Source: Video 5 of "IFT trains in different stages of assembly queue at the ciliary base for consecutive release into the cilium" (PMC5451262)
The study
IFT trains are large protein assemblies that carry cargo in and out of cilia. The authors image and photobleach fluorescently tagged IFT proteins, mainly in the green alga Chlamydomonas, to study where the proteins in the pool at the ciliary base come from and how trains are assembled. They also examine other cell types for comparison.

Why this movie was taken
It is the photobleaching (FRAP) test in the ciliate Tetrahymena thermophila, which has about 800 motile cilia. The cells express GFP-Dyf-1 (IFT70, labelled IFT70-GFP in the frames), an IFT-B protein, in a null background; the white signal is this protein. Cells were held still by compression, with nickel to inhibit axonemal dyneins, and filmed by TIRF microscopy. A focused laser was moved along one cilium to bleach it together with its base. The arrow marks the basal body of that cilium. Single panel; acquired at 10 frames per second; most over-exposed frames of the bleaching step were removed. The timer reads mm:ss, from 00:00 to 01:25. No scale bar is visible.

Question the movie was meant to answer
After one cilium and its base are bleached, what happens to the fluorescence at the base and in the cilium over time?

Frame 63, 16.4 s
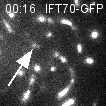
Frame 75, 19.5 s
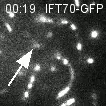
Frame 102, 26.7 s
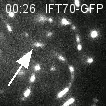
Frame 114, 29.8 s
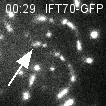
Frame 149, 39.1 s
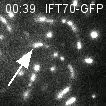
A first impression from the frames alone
The base refills well before any distinct train leaves: an open pool with a long delay before export. The bleached base is dark at 6.1 s, distinct at 16.4 s and clearly larger by 26.7 s. The first resolvable train is only travelling from about 34 s, while the shaft is still dark. Base first, shaft second argues against closed recycling between cilium and base, and favours capture of IFT70 from the cell body. The delay of roughly 18 s between visible docking and visible export suggests a residence or assembly time at the base, so new protein is not passed straight through. An even fainter streak at 20-25 s could shorten this delay.

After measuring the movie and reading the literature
Cilium base refills before transport trains leave
In the one Tetrahymena cilium that was bleached, fresh transport protein gathered at the base before the first resolvable train crossed the shaft, as the authors already report and plot from more cells; the proposed 18-second delay rests on a focus change and on an arbitrary choice of 'first train'.

Cilia are supplied by trains of transport protein assembled at the ciliary base. The first reader proposed that, after one Tetrahymena cilium and its base are bleached, the base refills about 18 s before the first train leaves, so that protein comes from the cell body and waits at the base. Two things this claim needs, base-only or cilium-only bleaching and many cilia with paired times, cannot be had from these files. Everything here rests on one bleached cilium.

In that cilium (1 of 1) the order is real. The base is at background until about 9 s, rises detectably from 11.6 s and reaches half its pre-bleach brightness by 21 s. Nothing is measurable just beyond it until about 21.5 s, and the first resolved train crosses the middle shaft at about 36-42 s. No return train is seen in the middle shaft before the base refills, so supply from outside the cilium is likely; close to the base the test is too noisy to decide.

The 18 s figure does not stand. The base looks suddenly distinct at 16.4 s because focus changes: 6 of 6 unbleached bases brighten at that frame while distal parts change in both directions. Corrected against neighbours, the base continues a climb begun near 11.6 s. At the other end, signal lies beyond the base by about 21.5 s and a front creeps outward at 24-33 s. The lag is thus about 10, 12-21, 22-24 or 35 s depending on the event chosen. An earlier faint streak that I took for a train failed a stricter test: its direction cannot be told. Trains too dim to see could still shorten the lag, and saturation and a refilling cytoplasm add uncertainty.

One IMCD3 cilium shows a similar order, but its shaft also brightens weakly while the base refills. In Video 7, KAP-GFP shows base first; IFT54 is undecided.

The source paper already contains the result with larger counts: base maximum 74% at 29 s (n=10), first unbleached trains at 17.1 s (STD 8 s, n=20), and recruitment from the cell body. Figure 4D-F appears to show this cell, including the sudden rise. Queuing and assembly at the base is its main argument, and worm work finds similar pauses. Seen: base before resolved train. Untested: why it waits. What is added is a caution that the step in the curve is largely optical and that this movie cannot give a residence time.

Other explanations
1. Focus change creates the appearance at 16.4 s: 0.95 for the step (6 of 6 bases brighten, distal loci mixed); under 0.05 for the whole recovery, which starts at 11.6 s while neighbours are fading to 0.82.
2. Early trains carry too little unbleached protein to be seen, so export starts with docking: about 0.35. At 7-20% base recovery a train may be below the noise (proximal search noise 11.6). No positive evidence for such a train.
3. Bleached trains already queued leave first (the authors' queue model): a form of the best explanation; this movie cannot separate it from assembly time.
4. Closed recycling from unbleached protein in the same cilium: about 0.05. No return line in the mid shaft before docking; the proximal shaft is not decisive.
5. Slow exit caused by compression, nickel or laser damage: about 0.3 as a contributor. Trains also linger near the base in at least one unbleached neighbour (lower neighbour), so the lingering is not specific to bleaching. Untested without a no-nickel control.

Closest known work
Nearest: PMC5451262 (source, opened): same movie, same order, same open-system conclusion, n=10 and n=20. Left as new: only the lag inside one cilium, which is imprecise, and the note that the step in the curve is a focus change. 
PMC11970479 (opened, passages): C. elegans single-molecule work; IFT-B pauses longest (>9 s) before entry; cites about 9 s assembly in Chlamydomonas and a Xenopus FRAP study (not opened). Same idea, different organism and method. 
PMC6682161 (opened, passages): Tetrahymena GFP-DYF1 train velocity and frequency; no base FRAP in the passages read. 
PMC11043347 and PMC8041816: search abstracts only; sequential loading in C. elegans, and STORM of IFT at the Tetrahymena base.

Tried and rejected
An anterograde streak at 18-23 s: withdrawn, because outward and inward lines score equally (16.4 each) and slope-searched noise reaches 11.6. 
A pre-docking return train: not found in x=54-70; undecided in x=43-52. 
Drift: the three tracked spots move under about 1 px over frames 62-145, too little to create the base signal; up to about 2 px by the end. 
Repeated or spliced frames: only the bleach block and frame 63 stand out. 
Lamp change at frame 63: disfavoured, distal loci do not brighten together. 
Recovery half-time: not fitted, because of saturation and focus changes. 
Video 7 IFT54: base 80 to 106 by frame 62, but crossing return trains prevent a first-train time from box means.

